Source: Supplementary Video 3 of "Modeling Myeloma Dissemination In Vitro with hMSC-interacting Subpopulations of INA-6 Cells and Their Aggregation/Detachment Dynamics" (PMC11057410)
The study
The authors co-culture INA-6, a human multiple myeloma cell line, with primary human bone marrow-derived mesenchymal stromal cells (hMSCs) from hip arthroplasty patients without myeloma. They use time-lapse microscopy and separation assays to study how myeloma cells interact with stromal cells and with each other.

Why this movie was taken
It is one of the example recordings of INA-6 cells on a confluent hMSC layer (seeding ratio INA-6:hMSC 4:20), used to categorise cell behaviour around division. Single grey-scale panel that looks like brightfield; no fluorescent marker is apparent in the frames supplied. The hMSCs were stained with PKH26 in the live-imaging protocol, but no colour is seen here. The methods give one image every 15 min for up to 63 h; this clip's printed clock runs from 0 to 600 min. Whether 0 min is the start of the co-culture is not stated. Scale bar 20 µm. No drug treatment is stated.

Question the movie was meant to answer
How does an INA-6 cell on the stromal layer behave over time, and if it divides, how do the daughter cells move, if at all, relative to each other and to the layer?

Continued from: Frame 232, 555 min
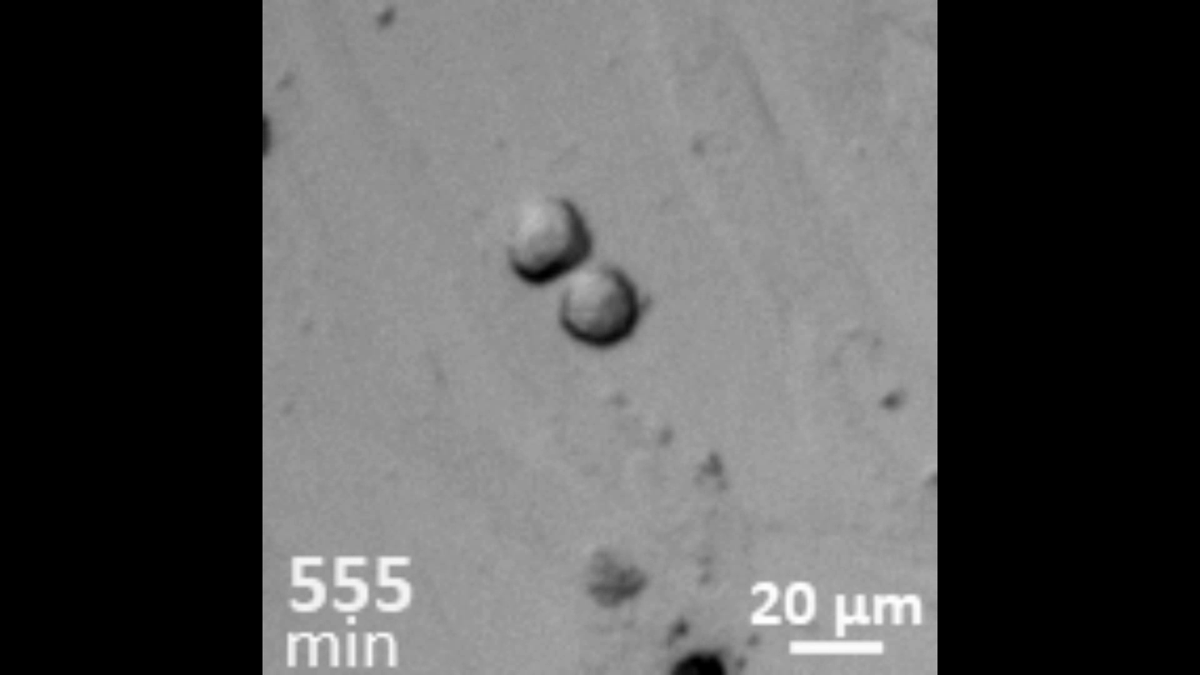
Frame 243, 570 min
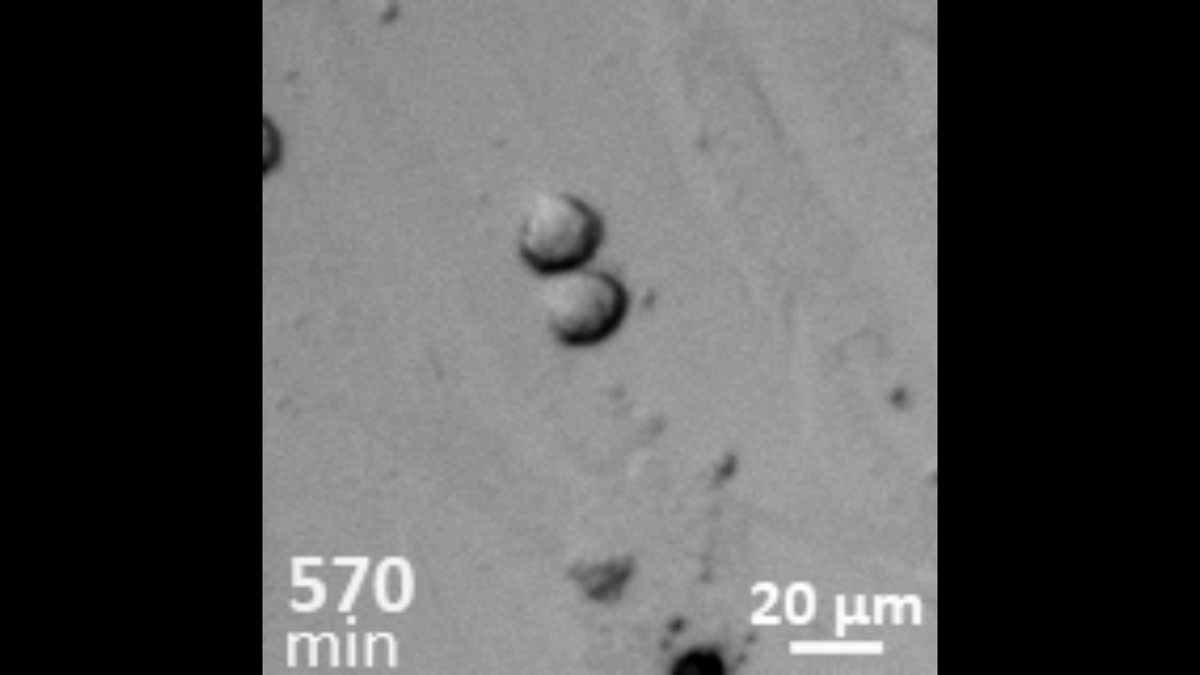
The INA-6 daughters swing back, still linked more than eight hours after cleavage. Their axis turns by about 18°, roughly undoing the previous swing, as each moves nearly 3 µm in largely opposite directions. Their centres close slightly, from about 18 to 17 µm, so the contact bears a reversal without parting, as expected of a flexible adhesion. Particles on the stroma below the pair shift about 3 µm, but some one way and some the other, while the particle beside the sister moves less than 1 µm. Uneven hMSC pull could add to the turn, but crawling or cortical forces probably contribute.

The sister draws about 3 µm clear of that particle, confirming that the spur was not her protrusion. She now bulges faintly on the opposite side. The first daughter loses its blunt corner and rounds up, so that deformation was again brief.

The cell at the field edge returns about 3 µm into view, not in step with a nearby particle, so it may be moving by itself.

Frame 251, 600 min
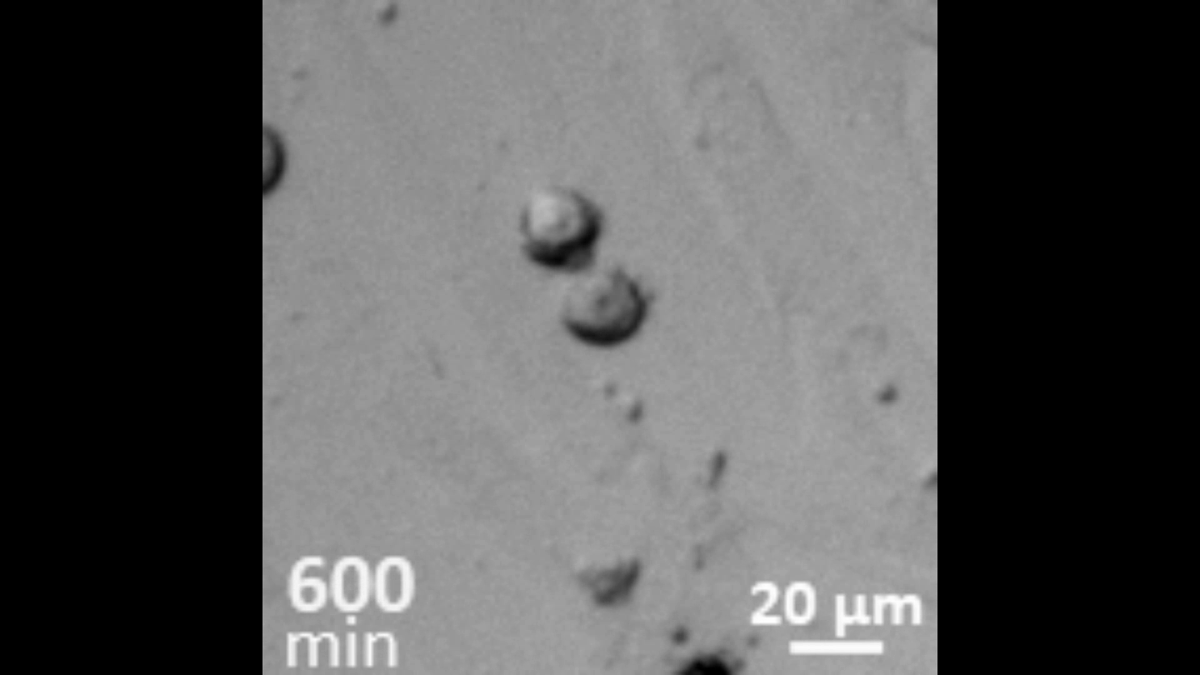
The INA-6 daughters end the recording nine hours after cleavage with their contact strained. By 585 min the sister had swung about 6 µm and become oval, blunt-tipped over the particle, while the first daughter moved about 2 µm; their axis turned by about 15°. By 600 min the sister has rounded and swung partly back, yet their centres lie 19 to almost 20 µm apart. They were as far apart at 390 min, but then the sister was stretched oval and met her partner; now both bodies are rounder and a faint gap lies between them.

A bulge of about 4 µm on the first daughter now faces the sister, and a small dark nub sits on the sister's margin beside the gap. Both could be membrane drawn out by a remaining adhesion or bridge, or the bulge could be a bleb from local cortical weakening; the faint gap hides whether contact persists. Both cells show internal dark spots, but particles look crisper too, so focus may contribute. The spur on the sister's far side is probably the particle again.

Stromal particles move unevenly, by up to about 5 µm, so the hMSCs could supply some pull. The earlier loosening reversed, so this need not be final separation. Neither daughter has dispersed or spread.

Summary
In marrow, stromal cells hold myeloma cells through adhesion molecules and supply survival signals. Here, a single INA-6 cell about 20 µm across rested on a confluent hMSC layer and divided. It was still undivided at 45 min and had a furrow by 60 min. By 75 min it had given two touching, round daughters about 16 µm across.

To 165 min the sisters pivoted around each other while staying about 15 to 16 µm apart. A faint streak on one of them was not a protrusion: it was a small body on the layer that lay beside the mother before she divided. From 180 to about 255 min the pair travelled roughly 20 µm over the layer. Their contact loosened at 225 min and closed again by 255 min.

From 270 min they mostly rocked in place, with their centres about 17 to 19 µm apart. Both deformed briefly and repeatedly, but neither flattened onto the stroma. At 600 min the spacing was about 19 to 20 µm, and a bulge on one daughter faced the other across a faint gap. A flexible link held them for most of this time, either adhesion or a midbody bridge.

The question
The movie answers the question partly. It shows clearly that this INA-6 cell divides on the layer (0 to 75 min) and that its daughters pivot, travel together and then rock in place without dispersing (165, 255 and 510 min). Their movement relative to the stroma is less certain, because the layer's particles shift unevenly, so crawling cannot be fully separated from hMSC movement or fluid flow.

The frames do not show whether either daughter adheres to an hMSC, or what joins the sisters. Duration does not settle it, because fibroblast daughters that cannot spread or pull can stay bridged for hours (PMC5823655). Contact at 600 min is uncertain, so later separation remains possible. One division also cannot show how often daughters stay or leave.

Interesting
1. The sister contact loosens and recovers. Spacing rose to about 18.5 µm at 225 min and fell to about 16 µm by 255 min. This could be a tether or renewed adhesion. I am confident of the spacing change but not of its cause. Imaging a membrane and midbody marker every minute, with and without blocking candidate adhesion molecules, would test it.

2. The pair changes from travelling to rocking at about 255 to 270 min. This might reflect a change in daughter motility after mitosis, a local hold or less stromal drift. I am moderately sure of the change and unsure of the cause. Tracking many pairs against labelled hMSCs, and on cell-free plastic, would separate these.

3. Both cells reshape repeatedly without spreading, and a bulge faces the sister at 600 min. Actomyosin activity could drive this without firm substrate adhesion. I am confident of the shape changes and less sure of the mechanism. A live actin reporter with myosin inhibition would show whether the bulge is a bleb or membrane pulled by adhesion.

